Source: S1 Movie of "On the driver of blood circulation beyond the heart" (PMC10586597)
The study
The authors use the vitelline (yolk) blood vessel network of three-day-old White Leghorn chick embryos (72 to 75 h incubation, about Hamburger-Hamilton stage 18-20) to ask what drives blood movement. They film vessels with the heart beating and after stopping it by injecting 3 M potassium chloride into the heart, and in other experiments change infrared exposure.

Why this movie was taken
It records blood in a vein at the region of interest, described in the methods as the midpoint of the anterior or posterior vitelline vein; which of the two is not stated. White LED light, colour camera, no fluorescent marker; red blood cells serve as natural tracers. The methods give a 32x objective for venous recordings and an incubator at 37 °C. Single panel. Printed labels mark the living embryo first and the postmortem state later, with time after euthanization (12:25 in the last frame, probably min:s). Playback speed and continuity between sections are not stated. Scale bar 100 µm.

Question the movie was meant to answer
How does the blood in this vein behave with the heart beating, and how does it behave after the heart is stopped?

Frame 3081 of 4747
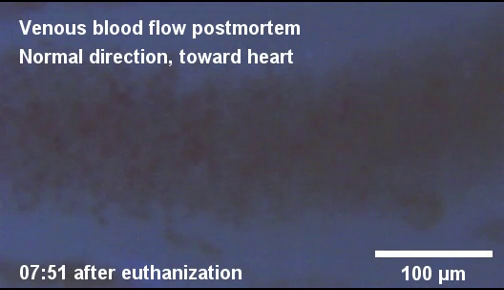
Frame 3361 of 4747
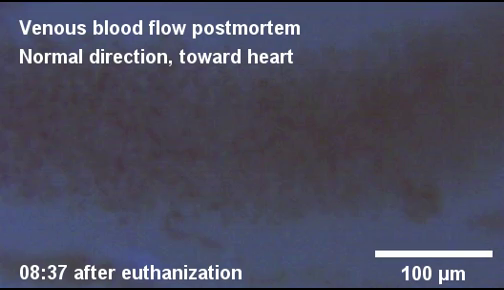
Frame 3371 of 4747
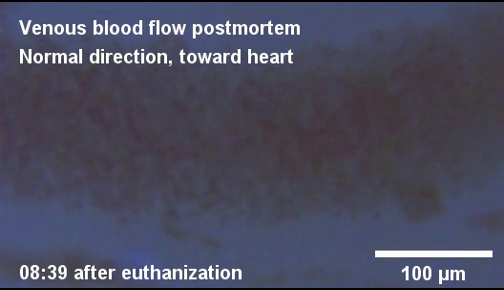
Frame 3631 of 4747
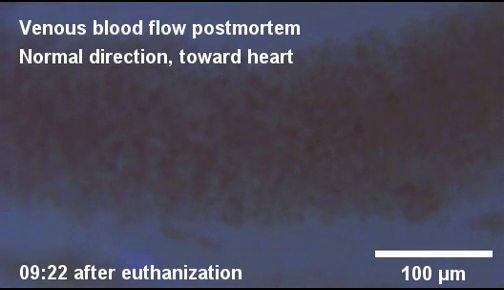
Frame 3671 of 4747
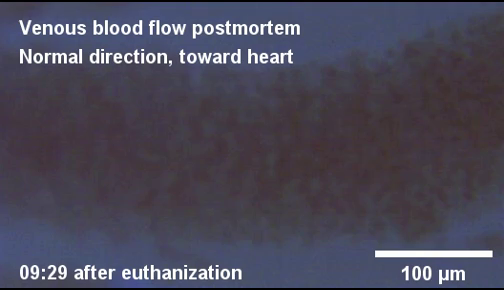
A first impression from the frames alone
The vein refills with erythrocytes minutes after cardiac arrest while its flow slows without reversing. The erythrocyte column widens from about 90-95 µm to about 160 µm and plasma gaps become scarcer, while midstream cells slow from about 50 to 4 µm/s in the same labelled direction. A drained vein refilling by backflow from the heart side would show reversed cells, and none were found where cells could be followed. Inference: blood still arriving from the yolk sac plexus meets a stalled exit at the heart and pools in a compliant vein. The background does not predict this second phase.

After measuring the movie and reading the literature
Drained vein refills after heartbeat stops, flow forward
In one recording of a chick embryo whose heart was stopped, a yolk vein that had partly drained of red cells filled up again minutes later, while the blood in it kept creeping towards the heart and slowly came to a halt.

What no movie here can show comes first: the heart's inlet, the vein wall and pressure are out of sight, and only every eighth frame was available. Why the vein refills is therefore untested.

That it refills in S1 is clear. With the heart beating, red cells fill a channel about 170-180 µm wide. After arrest the column thins to about 85 µm near six minutes. From frame 2561 to 4001 it widens to 141-145 µm, and its optical load rises about 2.5-fold by frame 3601 and further afterwards, in three of three columns measured. Midstream cells slow from about 56 to 5 µm/s and almost stop. They keep their direction: of 128 frame pairs between 2574 and 3600, 85 could be followed after removing the stationary background, and 85 of 85 moved toward the labelled heart side. Without that step it was 79 of 81. The same tracker finds the labelled reversal in S2, 7 of 7. The reader's 160 µm is reached only after the field was moved.

The repeat is partial. In S2, load rises by about 24-39% late on while flow slows, and most trackable pairs move heartward (33 of 33 background-removed pairs in 3720-4150 and 4210-4540, though 26 of 29 raw). But the widening is small and uneven, and one stretch could not be tracked. In S3, the heart-side stretch of one vein becomes dark and packed while its outer end stays pale. In S5, arteries lose red cells over similar minutes.

The likeliest account is ordinary circulation: blood left in arteries and capillaries drains forward into a soft vein, the stopped heart resists its exit, and the vein fills until flow dies. Early S1 filling rate and speed fit a few millimetres of downstream vein. Later S1 and all of S2 do not fit a shut end; in S2 most blood was still leaving. Cells crowding as they slow remains a live rival, and a thinning clear layer beside the wall, like that shown for an artery in Fig 4, could contribute.

The paper's text reports only shrinking and thinning, and Fig 3B shows a full vein without remarking on it. Yet the authors' reply to a referee says the stopped heart made blood accumulate in veins and cut off flow. The interpretation is thus theirs, and delayed venous loading is known in pigs. What remains is an undescribed sequence, complete in one movie and partial in another. It matters mildly: the account of a stream that only thins is incomplete.

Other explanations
1. Slower flow alone concentrates red cells, with no resisting outlet: about 20%. For: load rises as speed falls, and S2 remained mostly through-flow with load rising more clearly than width. Against, in S1: load x speed is not constant but falls from 355 to 146, and the column itself widens by over 50% by frame 4001. Not excluded.

2. Backflow from the heart side: <3% in S1 (85 of 85 background-removed pairs heartward; raw 79 of 81). Not settled in S2 for 3290-3720, where only 4 of 6 raw and 1 of 3 background-removed pairs were heartward, too few to use.

3. Focus, tilt, brightness or stage shift as the main cause: about 5%. Jumps near 3640, 3665, 3897, 3970 and 4200-4350 inflate late values. Before 3630 the change is smooth in 3 of 3 columns and the background level is steady near 85. Tilt is not directly excluded: the second landmark tracker locked onto the caption.

4. A red-cell-free layer beside the wall thins while lumen size stays constant: about 10%, can coexist. The paper shows such a layer in an artery (Fig 4). The vein wall is not visible here, so red-cell column width is not lumen width. Against it alone: load rises about 2.5-fold from frame 2561 to 3601.

5. Osmotic or wall-tone effect of potassium chloride: untested, low.

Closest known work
Nearest: PMC10586597, the source (opened; review files 21, 22). Same: blood accumulates in veins because of the stopped heart, and this cuts off flow. Left as new: the drain-then-refill sequence, with timing, width and load, in S1 (and partly S2).

PMC12495131 (opened by passages): pigs; after fibrillation arterial pressure falls while central venous pressure rises, followed for 10 min. Same: delayed venous loading after arrest. Differs: pressures not images, adult mammal with reflexes.

PMC12644377 (opened by passages): review; at no flow blood distributes by compliance and systemic veins hold most of it. Same principle; no embryo, no imaging.

PMC4117980, PMC2866318, PMC8065436: seen only in search results, not opened; chick haemodynamic interventions.

Seven searches found no paper with a two-phase venous sequence, but they cover only PMC titles and abstracts; older postmortem-flow work cited by the source was not opened.

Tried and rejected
- Single-pair tracking before frame 2500: scattered, discarded.
- Dead-end filling length: consistent only for early S1; width and load disagree at 3100-3500, fails late and in S2.
- Landmark-spacing tilt test: failed, tracker and several edge readings caught the caption band.
- S2 strong repeat of widening: rejected. A first recheck with rows 64-256 showed no consistent widening and in places narrowing, but that window cut off the vein's upper edge; full-height columns show 90-98 to 115-116 µm over frames 2401-4500, yet rank correlations inside stable stretches run from -0.22 to 0.65.
- S2 direction during refill: 3720-4150, 9 of 9 background-removed (6 of 7 raw) of 54 pairs heartward; 4210-4540, 24 of 24 (20 of 22 raw) of 41; 3290-3720 unusable; 2400-3280, 7 of 10 background-removed with 3 away (6 of 8 raw, 1 away), 3 of 3 at a stricter threshold.
- OD before about frame 1200: unreliable because the vein fills the field.

